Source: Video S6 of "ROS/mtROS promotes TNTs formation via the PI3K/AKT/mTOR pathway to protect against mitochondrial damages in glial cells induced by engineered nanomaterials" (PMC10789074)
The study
The authors expose cultured glial cells (mouse primary cortical astrocytes and human U251 glioma cells) to cobalt nanoparticles, titanium dioxide nanoparticles or multi-walled carbon nanotubes. They examine cell damage and tunnelling nanotubes, which are thin membrane bridges between cells that can carry organelles.

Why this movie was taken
It is the cobalt nanoparticle condition in a set of four movies of mitochondria in living astrocytes (one unexposed control and three nanomaterials). The cells are primary astrocytes from the cortex of newborn C57BL/6 mice. Mitochondria are labelled with MitoTracker Red, displayed here as yellow-orange on black; there is no separate membrane or nuclear marker. Single panel, filmed on a high content screening system for 24 h, one image every 15 min. An HH:MM clock is printed in the first frame but is absent from the last. Scale bar 25 µm. The dose and the exact time of nanoparticle addition are not stated for this movie.

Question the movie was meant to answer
During cobalt nanoparticle exposure, how do the astrocytes and their contacts behave over time, and does mitochondrial label move between cells, and if so where and how fast?

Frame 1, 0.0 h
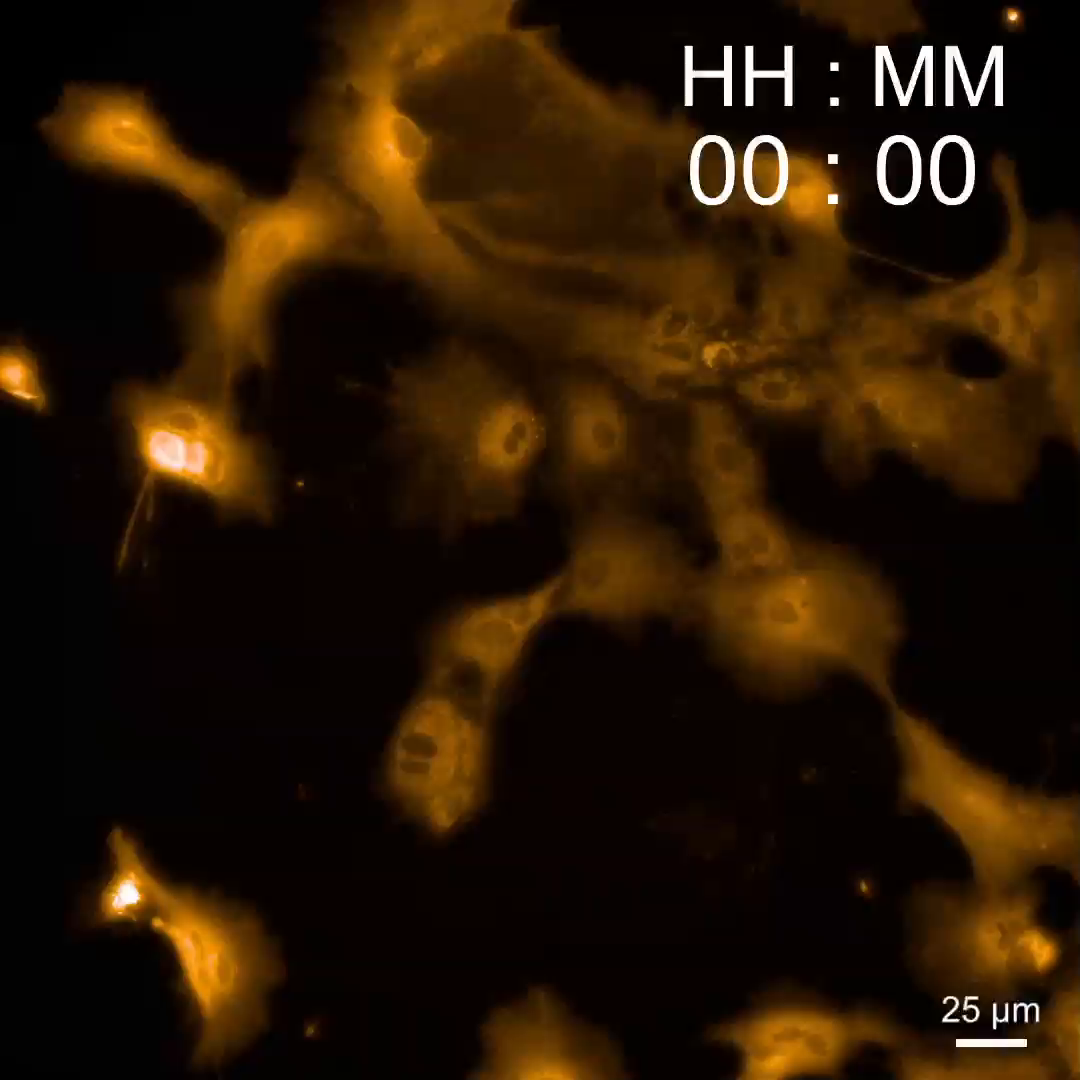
These cortical astrocytes spread flat on the dish and keep in touch through broad processes and cell borders. In other work, astrocytes also form tunnelling nanotubes, thin actin-based membrane bridges that can carry mitochondria, often from or toward stressed cells. Cobalt nanoparticles are known to release cobalt ions and raise oxidative stress, which can damage mitochondria. The experiment asks whether contacts, and the mitochondria within them, change under that load. MitoTracker Red enters mitochondria according to their membrane potential, so its distribution reports both organelle position and, less directly, energization.

At the start, most cells are spread and joined in a loose, sub-confluent network, with large cell-free gaps. The label fills cell bodies diffusely around darker nuclei rather than resolving into filaments; out-of-focus light, dye outside mitochondria or partial depolarization could each explain this. One thin strand already spans a gap between cells at the upper right, a nanotube candidate, though it could be a drawn-out process. The left-hand cell carries two intensely labelled, rounded bodies, possibly a compact or dying neighbour resting on it or being engulfed, and trails fine fibres with free-looking ends, probably retraction fibres. Since exposure timing is unstated, these signs of stress cannot yet be attributed to cobalt.

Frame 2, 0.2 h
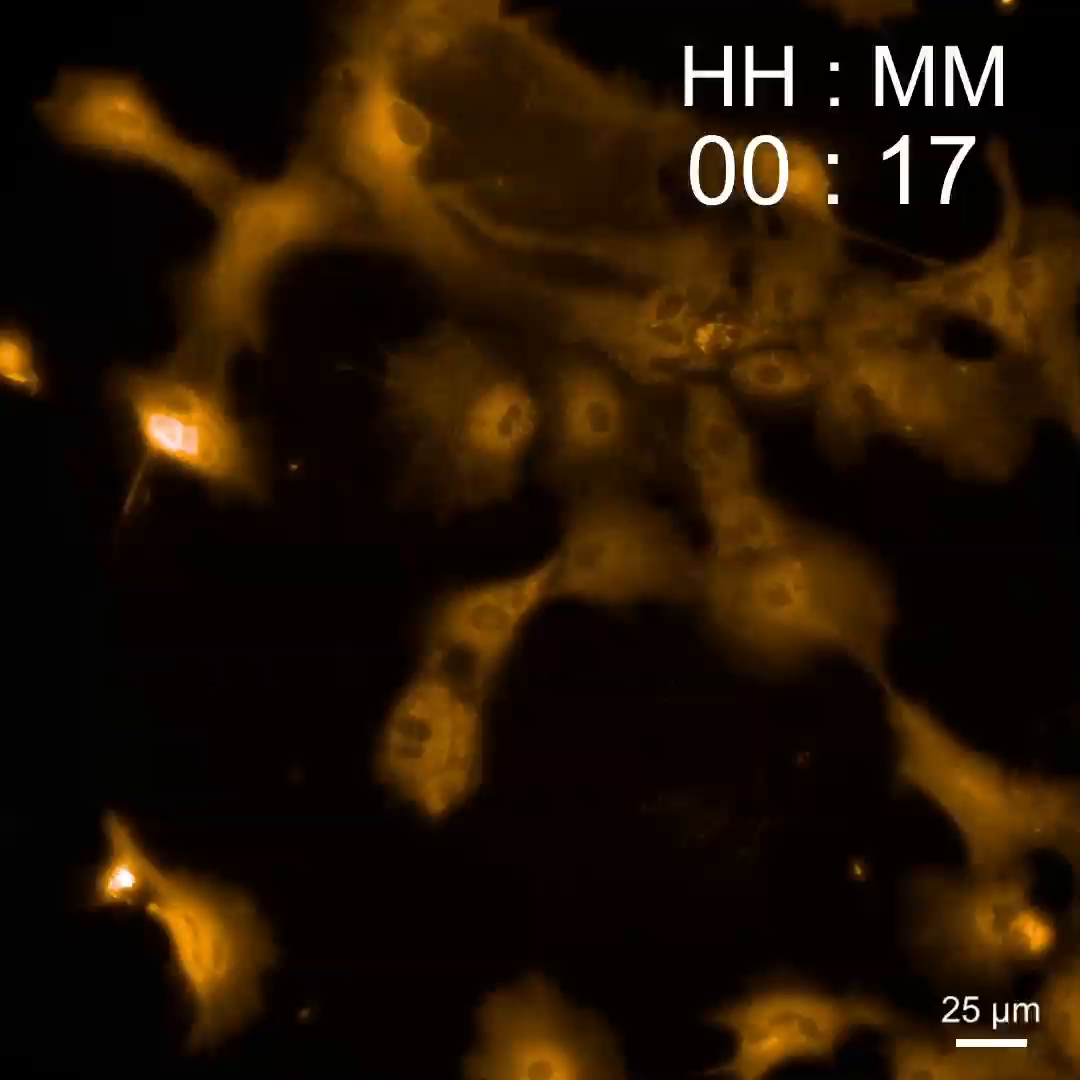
Over these 17 minutes the astrocyte network essentially holds. The same neighbours stay joined by the same broad processes, and no cell visibly detaches or collapses. The whole population shifts together, which is stage drift rather than migration. This stability fits adherent astrocytes, whose contacts usually remodel over hours, and gives no sign yet of acute cobalt toxicity.

The thin strand at the upper right still bridges its gap, so it is more than a momentary contact. No labelled body can be followed along it, so mitochondrial transfer is not shown. The fine fibres below the left-hand cell look shorter and fainter, perhaps because the cell is withdrawing them or they are losing adhesion. However, some nuclei nearby have also blurred, so a focus change could explain part of this. The two intensely labelled bodies remain on that cell, packed slightly closer, without clear spread of label into it. The slight general dimming could be focus or bleaching and is not evidence of depolarization.

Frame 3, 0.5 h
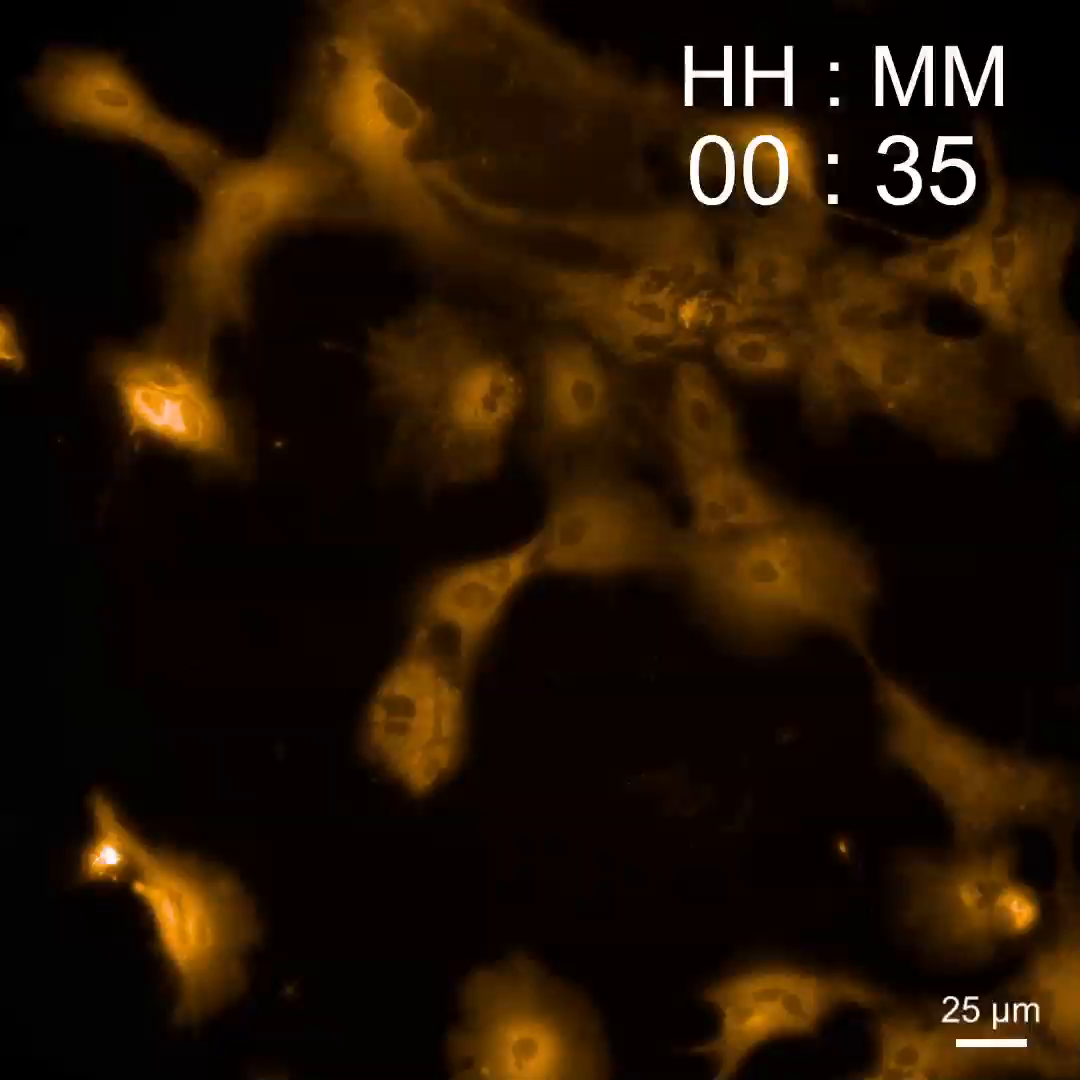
The left-hand cell is reorganising while the rest of the astrocyte network holds. Its two compact, intensely labelled bodies have lost their separate outlines and now form one irregular, lobed mass, with labelled curved contours around darker areas that may be nuclei. This makes an inert dying fragment less likely than I first suggested. A rounded cell flattening against its neighbour, or one cell rearranging its crowded mitochondria, fits better, though engulfment remains possible. Without a membrane marker, the wider label cannot be called mitochondrial transfer.

The fibres below this cell have shrunk to short stubs at its edge, consistent with retraction or detachment. Nuclei across the field are sharper, so the focal plane has shifted, which could hide fibres near the dish and alter the mass's outline.

Elsewhere the same broad contacts persist, and the upper-right strand still spans its gap with no traceable cargo. Widespread cobalt injury is still not evident at 35 minutes on the movie clock.

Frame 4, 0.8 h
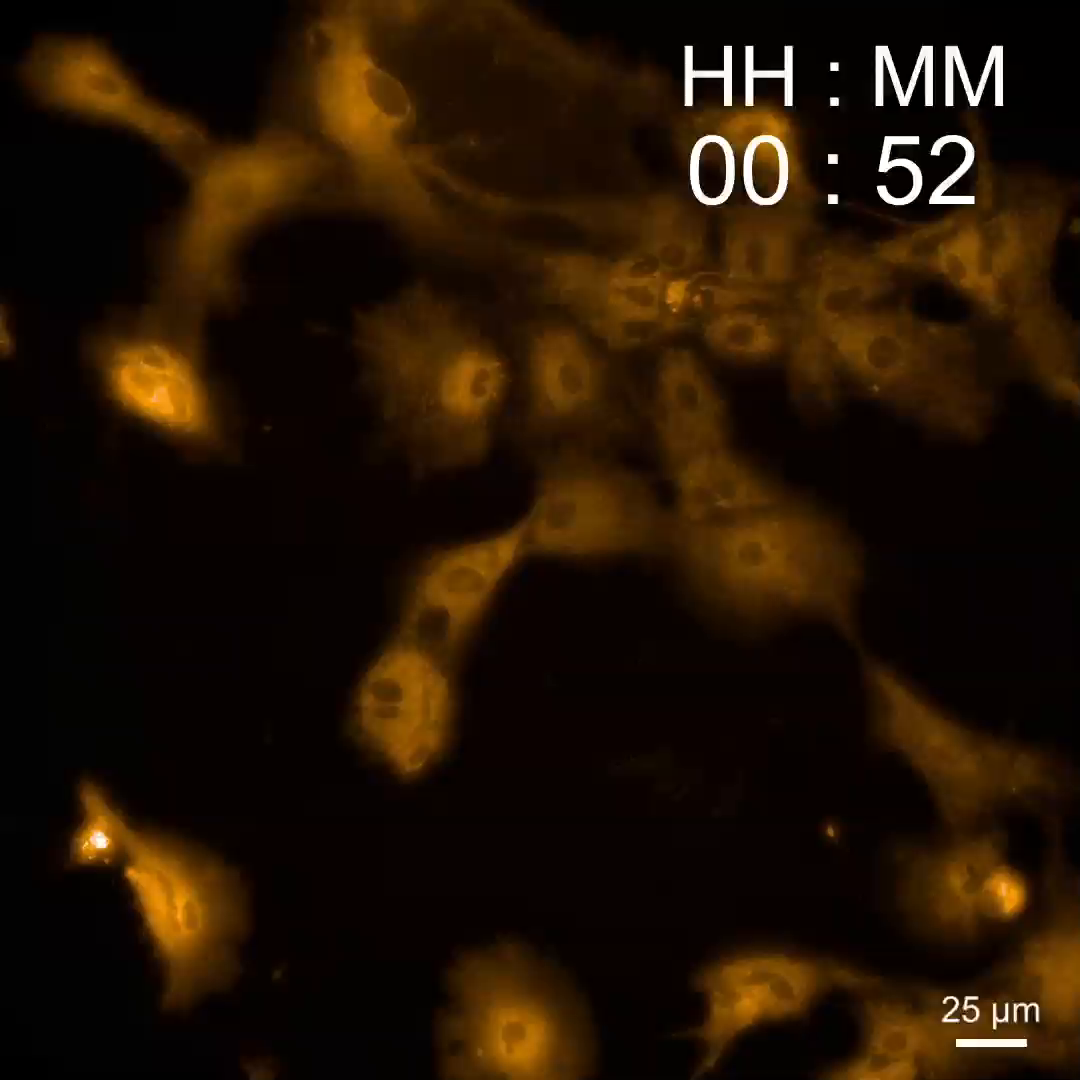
The left-hand cell continues to reorganise. Its intensely labelled, lobed mass has faded and blended into the surrounding cytoplasm, leaving curved contours around darker, nucleus-like areas. A rounded cell flattening, or crowded mitochondria dispersing within one cell, would both thin the label this way. A sealed, engulfed corpse would more likely have stayed compact, so engulfment loses some support. Depolarized mitochondria releasing dye could look similar, and this marker cannot separate the two. The fading exceeds the slight dimming elsewhere, and the compact bright body at the tip of the lower-left cell remains intense, so bleaching alone is a poor explanation, though focus may contribute. The fibres below the left-hand cell are no longer discernible.

The other astrocytes keep their broad contacts and mostly move together with stage drift. The upper-right strand remains partly visible, without traceable cargo. At 52 minutes, remodelling is local, with neither widespread injury nor mitochondrial transfer evident.

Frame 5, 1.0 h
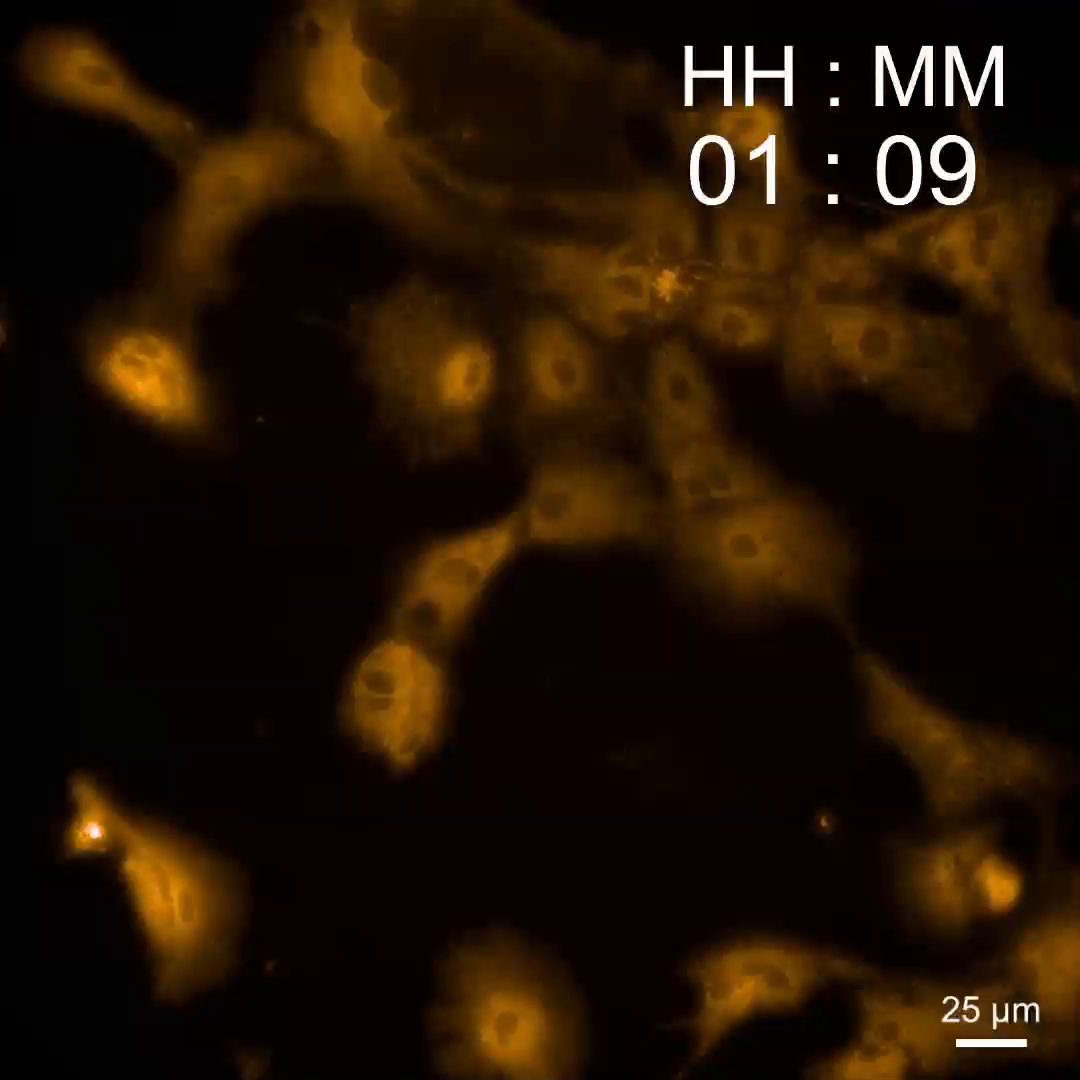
The astrocyte network still holds, and the clearest change is inside the crowded group at its centre. Where several cell bodies meet, a compact, strongly labelled deposit, already present at 52 minutes, now looks like a ragged rosette of granules, while the curved contours beside it have faded. Clustered mitochondria fragmenting or being repacked could look like this, as could labelled debris on the cells or dye held in lysosomes. Focus has shifted slightly, so part of the new texture may be optical. The granules stay at the junction and no neighbour gains label, so this is not evidence of transfer.

The left-hand cell keeps its label around several dark, nucleus-like areas, and its earlier spreading appears to have slowed. The lower-left bright body persists. The upper-right strand has not visibly broken: stage drift has carried it partly behind the printed clock, and the stretch still exposed remains as a faint line across the gap, again without traceable cargo. The broad contacts remain, with no widespread rounding or detachment at 69 minutes.

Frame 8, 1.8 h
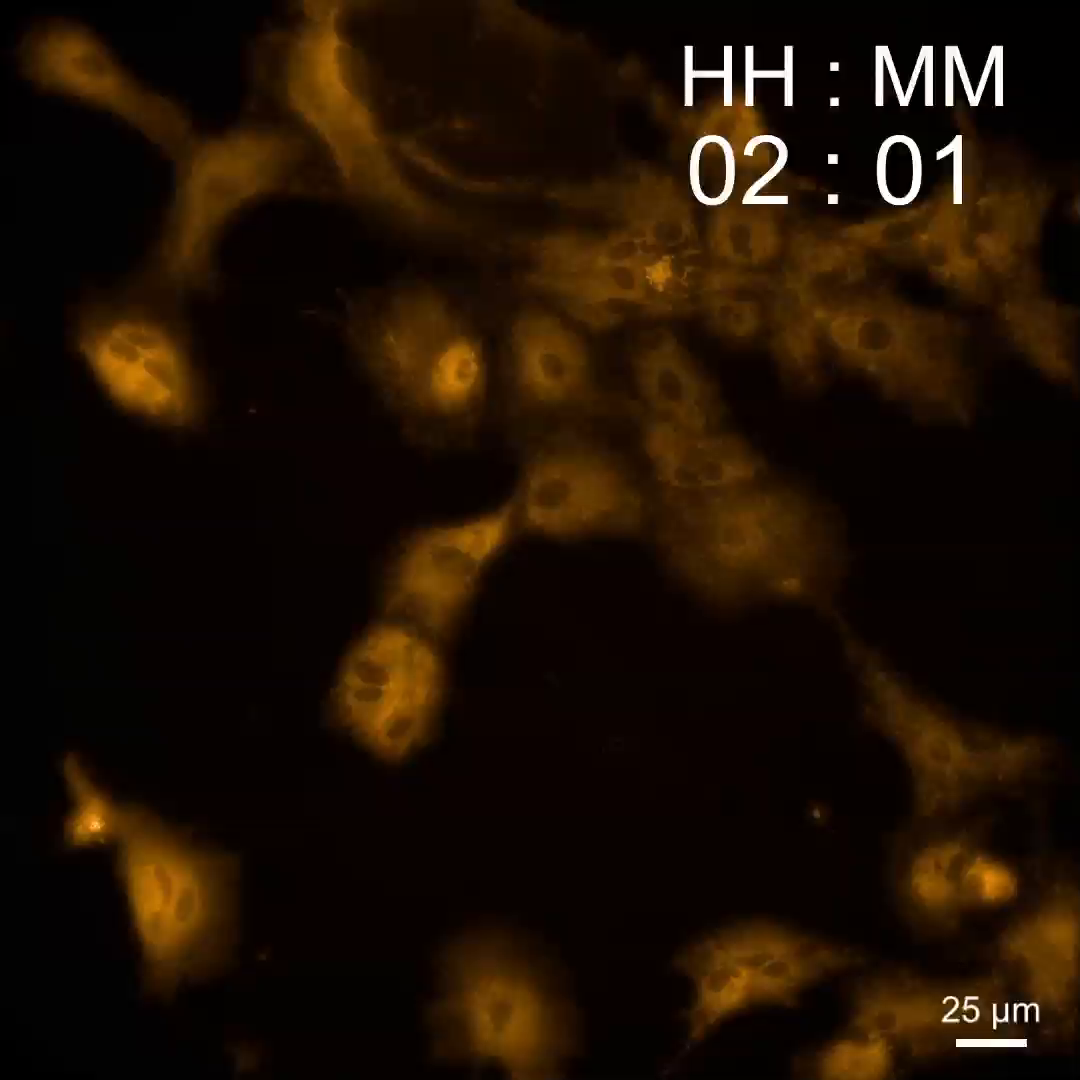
The astrocytes are remodelling locally while the network holds through 02:01 on the movie clock. The large cell at the network's lower edge gains a small, strongly labelled spot in its cytoplasm. The spot is faint at 01:09 to 01:27 and distinct by 01:44, and it shifts only about 4 µm toward the cell's lower margin by 02:01, still 15 to 20 µm short of the narrow process that reaches the next cell. It could be clustered mitochondria, a lysosome or debris. This cell's nucleus has also blurred, so the spot may partly have come into focus, and no passage along the process is shown.

Near the lower right, the cell beside the bright rounded body looks more compact and more strongly labelled, and that body has become lobed. Rounding or focus would explain this without transfer. The lower-left bright body has become less intense and more diffuse.

The granular rosette persists for nearly an hour, so it is a stable deposit rather than a brief fragmentation event. The curved contours beside it are visible again, so their earlier fading was probably focus. Widespread cobalt injury is still not evident.

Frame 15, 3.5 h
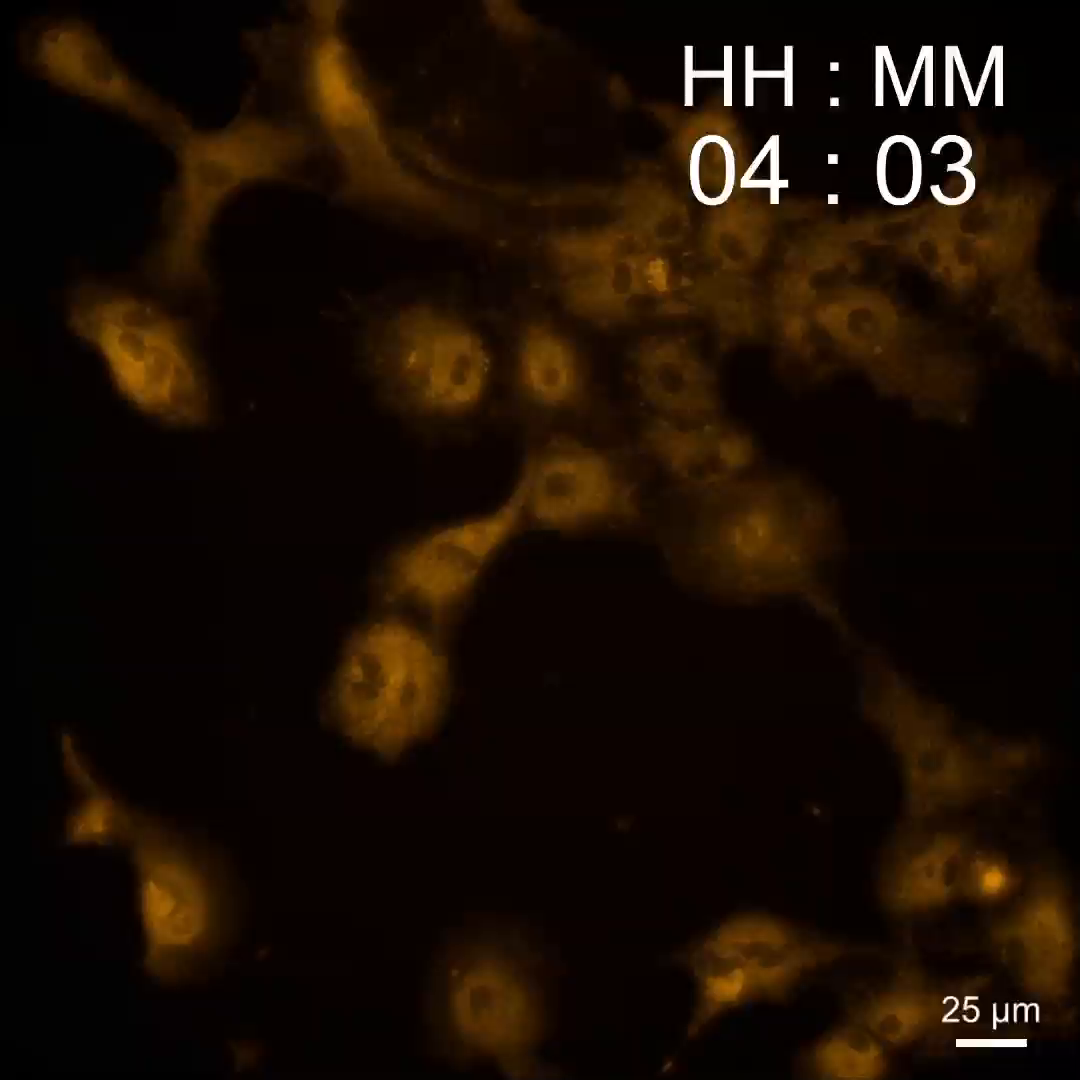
Several astrocytes are now drawing in their margins, although most remain attached and linked. In the central group, the small cell above the chain narrows and darker gaps open around it and its neighbours. The lower-left and bottom cells also become more compact. The changes build gradually over two hours, which suggests cytoskeletal contraction or weakening adhesion rather than abrupt lysis. Cobalt stress could drive this, but so could phototoxicity or normal remodelling.

The large lower-edge cell concentrates label around its nucleus while its periphery dims, probably as mitochondria gather or its centre thickens. Its bright spot slides about 5 µm more along the lower margin by 02:53, nears the process root as that margin draws in, and fades from about 03:28 without being seen to enter. Faint beads within the process stay in place instead of travelling, so delivery to the next cell is not shown.

Left of the central group, one cell's intense perinuclear label fades into a more even, granular pattern around two dark nuclei. The lower-right bright body shrinks to a compact spot. The rosette persists but is dimmer. General dimming of label also occurs in the unexposed companion movie, so it need not mean cobalt lowered membrane potential.

